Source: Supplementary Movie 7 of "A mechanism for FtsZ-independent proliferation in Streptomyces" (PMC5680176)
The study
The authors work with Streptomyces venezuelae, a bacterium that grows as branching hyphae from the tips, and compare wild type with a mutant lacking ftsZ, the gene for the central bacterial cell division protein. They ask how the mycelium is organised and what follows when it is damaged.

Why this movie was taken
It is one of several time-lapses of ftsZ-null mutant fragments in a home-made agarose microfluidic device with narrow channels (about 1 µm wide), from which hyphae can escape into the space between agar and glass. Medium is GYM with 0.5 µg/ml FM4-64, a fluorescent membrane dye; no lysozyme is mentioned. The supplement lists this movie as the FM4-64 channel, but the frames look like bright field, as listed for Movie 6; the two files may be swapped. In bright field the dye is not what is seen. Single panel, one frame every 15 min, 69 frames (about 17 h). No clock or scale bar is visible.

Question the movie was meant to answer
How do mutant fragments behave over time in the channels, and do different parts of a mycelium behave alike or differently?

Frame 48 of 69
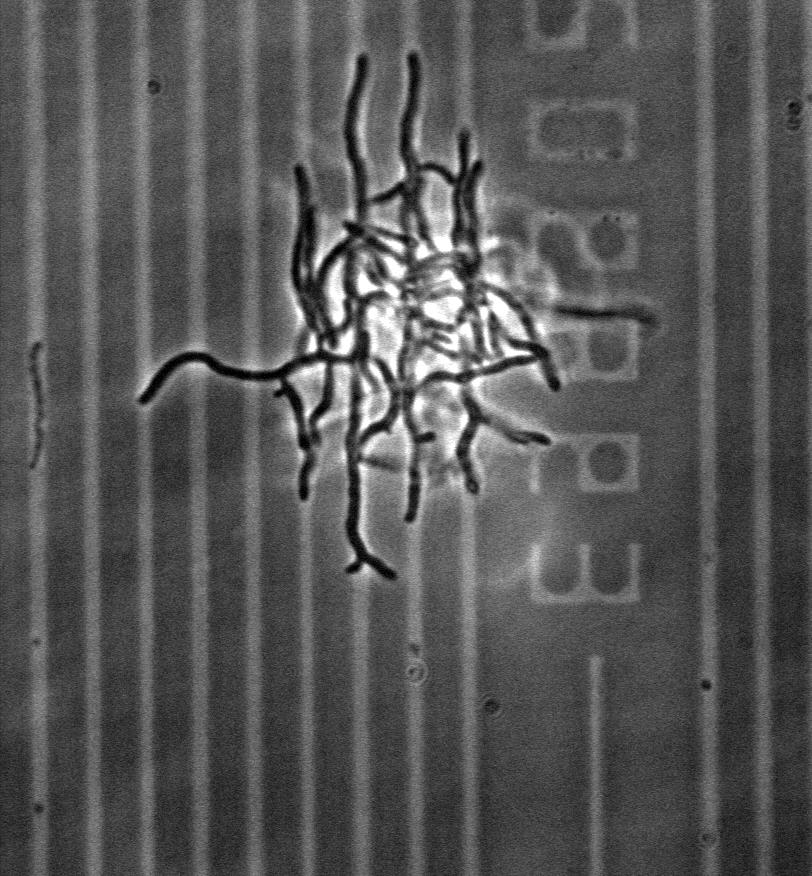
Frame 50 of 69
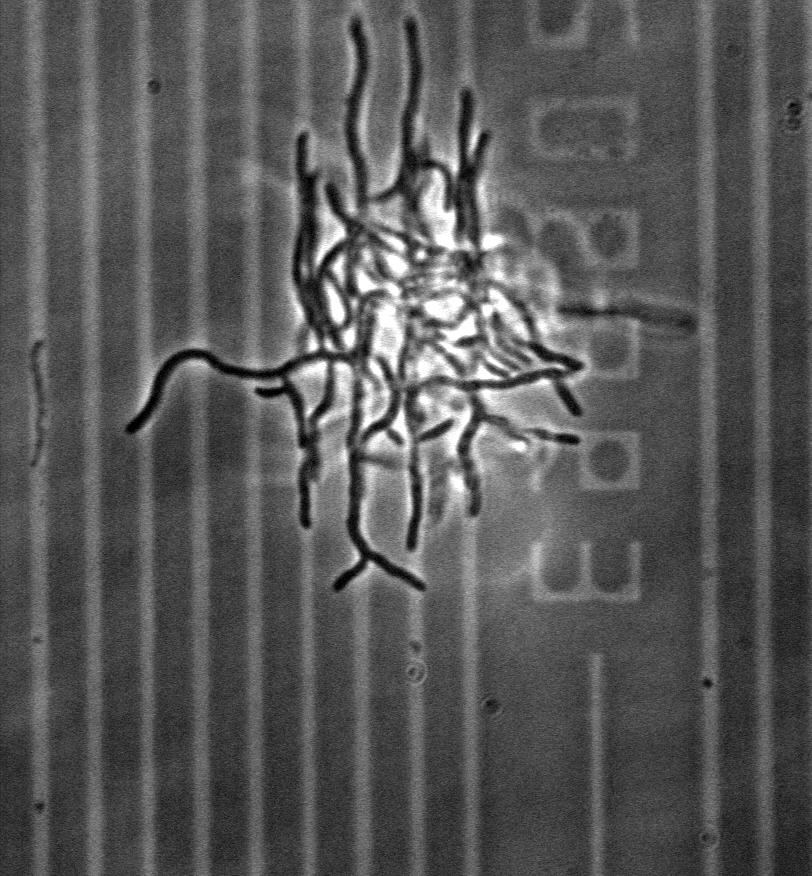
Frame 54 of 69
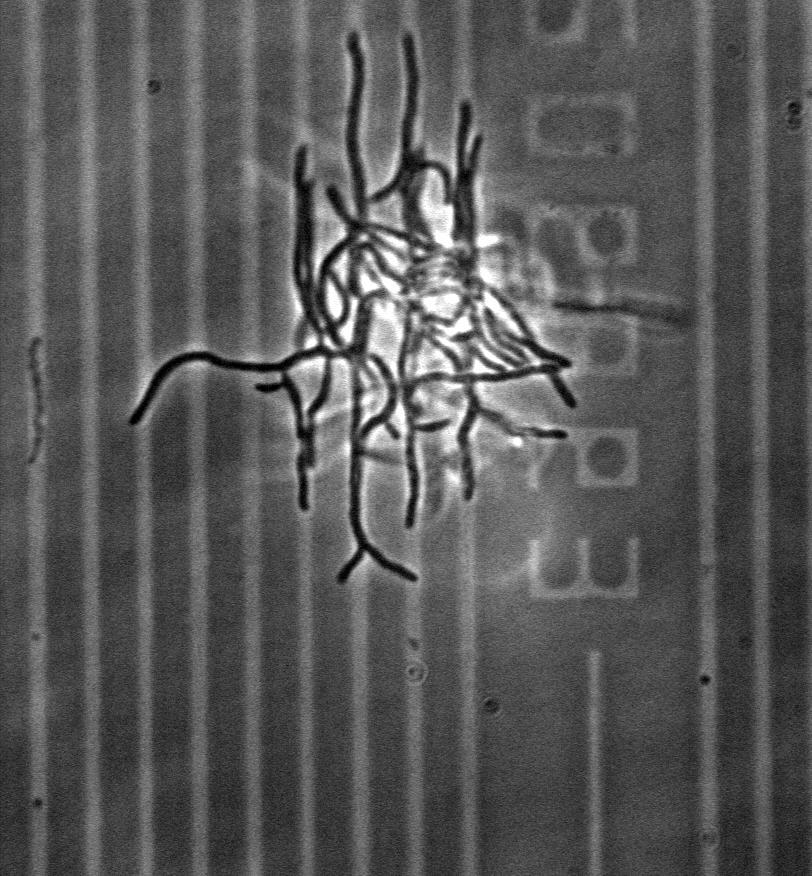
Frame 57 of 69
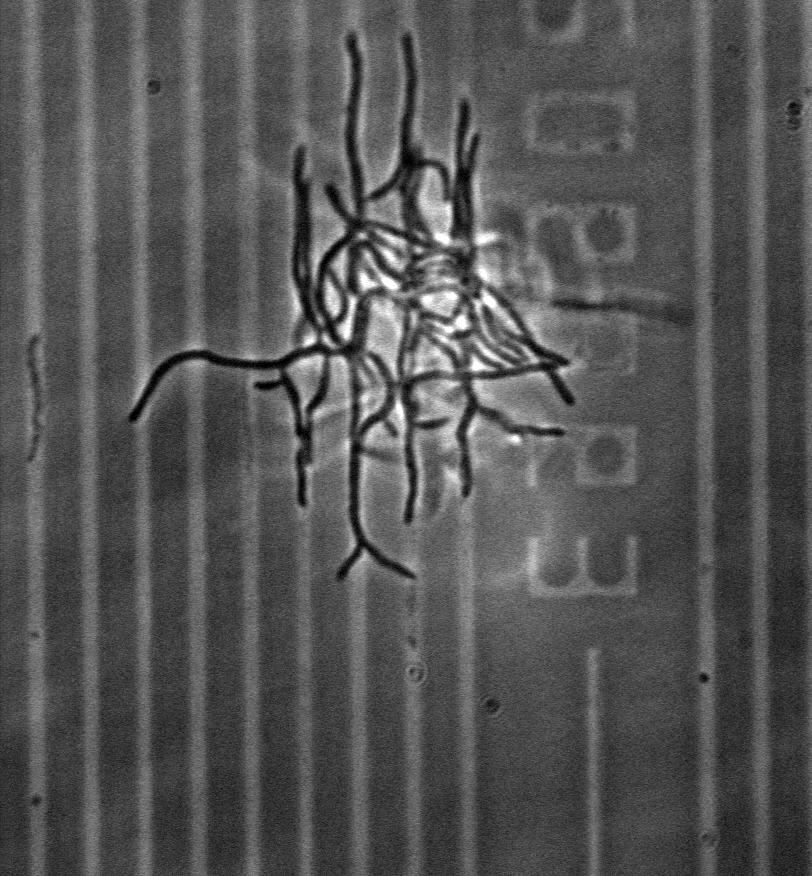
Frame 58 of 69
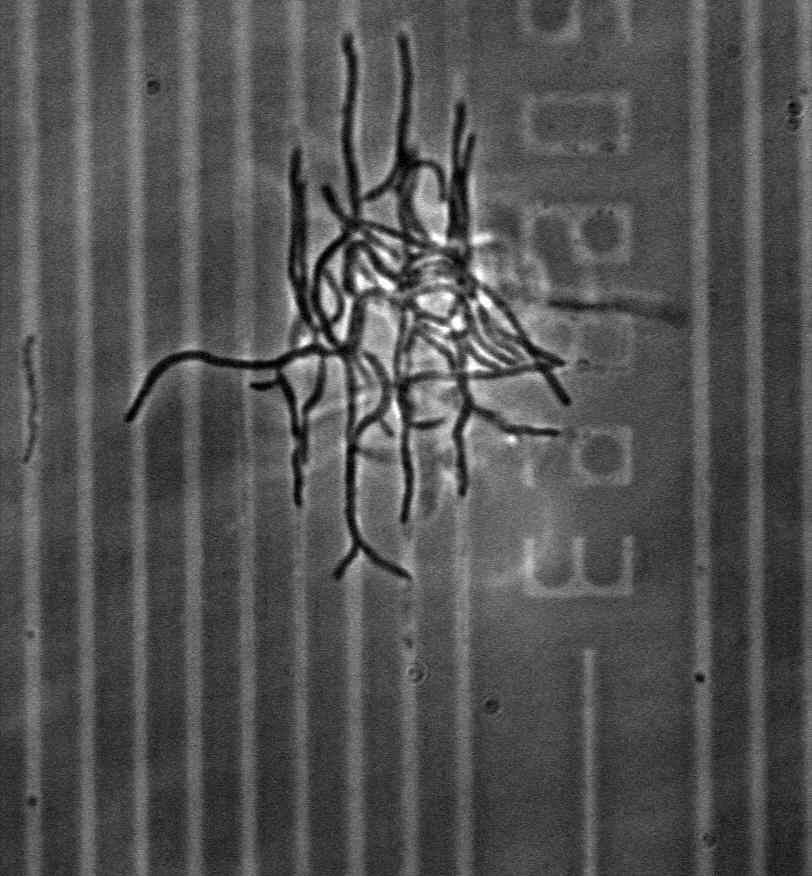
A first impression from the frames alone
The whole mycelium stops and shortens elastically within one 15-min interval, as if it held a single shared pressure. Seen: between frames 50 and 51 the tips on every side pull back relative to the channels. The overall span falls by about 4%, no further shortening is measurable afterwards, and no tip restarts. Established: turgor stretches bacterial wall, and growth cannot remove wall. Inference: one breach, or one loss of membrane integrity, depressurised a mycelium of dozens of arms with no effective pressure barrier. Distal arms whose membranes still looked smooth in the paired FM4-64 recording stopped too, so any internal membranes did not hold pressure. This most directly answers whether the parts behave alike.

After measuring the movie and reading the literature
Whole bacterial mycelium recoils before it dissolves
In both of two bacterial colonies that cannot build internal cross-walls, growth stopped and the whole colony sprang back on all sides within one 15-minute interval, well before it turned pale, which fits (but does not prove) a colony-wide loss of pressure.

Streptomyces hyphae are walled tubes stretched by internal pressure. Wild-type hyphae are divided by cross-walls; the ftsZ mutant has none. The first reader claimed that the mutant mycelium stops and springs back everywhere within one interval, as if it held one pressure. Pressure itself, the breach site and the speed of spread cannot be tested in frames 15 min apart.

The movement is real. In Movie 7 the mycelium shrank 3.6 +/- 0.15% vertically and 0.8% horizontally between frames 50 and 51, after mostly slight expansion. All eight tracked tips moved inward by 6-18 px. The paired FM4-64 recording, in the file labelled Movie 8, agrees at eight of nine landmarks, while a dead hypha moved 1-2 px. No tip restarts. Slow creep follows, so 'no further shortening' is slightly wrong. Dye saturates the tangle at 51, leakage appears at 54 and paling at 59-61.

The recoil repeats in the only other untreated mutant mycelium opened, making two of two: Movie 4 shrank 2.0% in bright field and 1.5% in FM4-64 at 44->45, against 0.1% for static texture. The two movies share one time base, yet these events are 1.5 h apart, which argues against a device-wide shock. A slow shared stress may still set the timing. In the lysozyme-treated mutant of Movie 18 growth stopped before paling but no sharp recoil was found, so I claim recoil only for the two untreated mycelia. In one wild-type event, lysis ended at a septum and neighbouring tips went on growing.

Movies 4/5 speak against a simple single pressure. After the first recoil the mycelium re-extended by 0.2-0.3%, which is 10-16% of the recoil, in both channels and also away from tips. It held until 48 and shrank another 0.8-0.9% at 49. Most dye patches faded meanwhile, while one side branch stayed bright. Some tension therefore remained. Partial sealing and viscoelastic settling are both possible. Movie 7 shows neither step, so this is one of two.

The paper already concludes that the mutant is one compartment, cites this movie as a further example of whole-colony lysis, and describes arrest 'as if turgor was lost' under lysozyme. Supplementary Fig. 2b shows a similar bright-core, still-dark mycelium at one time point. E. coli can leak protein and stay phase dark. What remains new is the measured recoil preceding paling in two of two mycelia: an expected extension, with a stepwise failure worth testing faster.

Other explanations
1. Drift or focus: rejected (<2%). Static regions and dead hypha move 0-2 px, tips 6-18 px in opposite directions, in both channels; the focus/stage jump is at frame 59.
2. Device-wide osmotic or temperature shock at frame 51: unlikely (about 5%). Movies 4 and 7 share a time base (zero-lag correlation of brightness fluctuations 0.98 fluorescence, 0.81 bright field; shared jump at 59), but first recoils are 6 frames (1.5 h) apart and Movie 4 only creeps at 50->51 (-0.16%).
3. Shared slow stress (crowding, nutrient, dye or light dose, confinement) setting the timing: not excluded (about 50%); compatible with the main explanation. Two of two mycelia failing within 1.5 h of a 17 h run points this way. No dye-free or light-free control exists here.
4. General permeabilisation or energy loss rather than one breach: not excluded (about 35%). Dye patches appear at many sites at once, and visible leak comes 45 min after recoil in Movie 7.
5. Active contraction or buckling: unlikely (<5%).
6. Many sealed compartments failing independently in one interval: unlikely (about 5%).
7. For the small re-extension in Movies 4/5: viscoelastic settling, or catching the recoil midway, rather than pressure recovery: not excluded (about 45%).

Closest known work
Nearest: PMC5680176 (source, opened). Same: one compartment, whole-mycelium failure, arrest as if turgor was lost while phase dark (under lysozyme), abrupt shrinkage in S. coelicolor. Left as new: measured recoil in all directions in 2 of 2 delta-ftsZ mycelia without lysozyme, before paling; two-step recoil in 1 of 2.
PMC3869158 (opened, passages): E. coli after hypo-osmotic downshock can lose GFP yet stay phase dark, with lesions that may reseal. Differs: single cells, induced shock.
PMC4990651 (opened, passages): cross-membranes said to compartmentalise S. coelicolor hyphae independently of FtsZ; no pressure or recoil test.
Openings only, not opened: PMC8748795 (sepX mutants without cross-walls), PMC8372035 (beta-lactam lysis and turgor), PMC5519613 (cut Aspergillus hyphae).

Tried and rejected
- My first report gave the Movies 4/5 re-extension as about a quarter of the recoil, from tip shifts. The sub-pixel field gives 10-16%; corrected.
- Whole-pixel Movie 4 strains (-2.15, -1.10%) are replaced by sub-pixel values. A check has no Movie 7 data.
- Per-arm strains are unreliable because straight walls match along themselves (-0.1 to -17%, some positive); no claim about arms differing.
- Side-branch intensity boxes were misplaced in a check, redone in a check. Patches along the side branch move inconsistently, so its own recoil is undecided.
- Debris templates in a check gave spurious matches (one 16 px); the dead hypha was used instead.
- Several cross-channel 44->45 tip matches in a check disagree (L1 14 px bright field, 4 px FM4-64); the field was used.
- Wild type: no coherent neighbour shift at 32->33 (median 0). The overlay shows the lysed segment ending at its septum with adjoining tips still extending; patches next to the septum moved about 3 px, correlation 0.64-0.8, so slight pulling on the attached neighbour is possible. Bright-field recoil of wild type not tested.
- Lysozyme Movie 18: tips slow to a stop by about frames 96-98, paling 102-106 (5 min frames), no sharp recoil; counts against generality.
- In Movie 5 leakage begins within about one frame of the second recoil, so the 45 min recoil-to-leak delay is a Movie 7 value only.
- FM4-64 saturates; peak ratios are lower bounds.

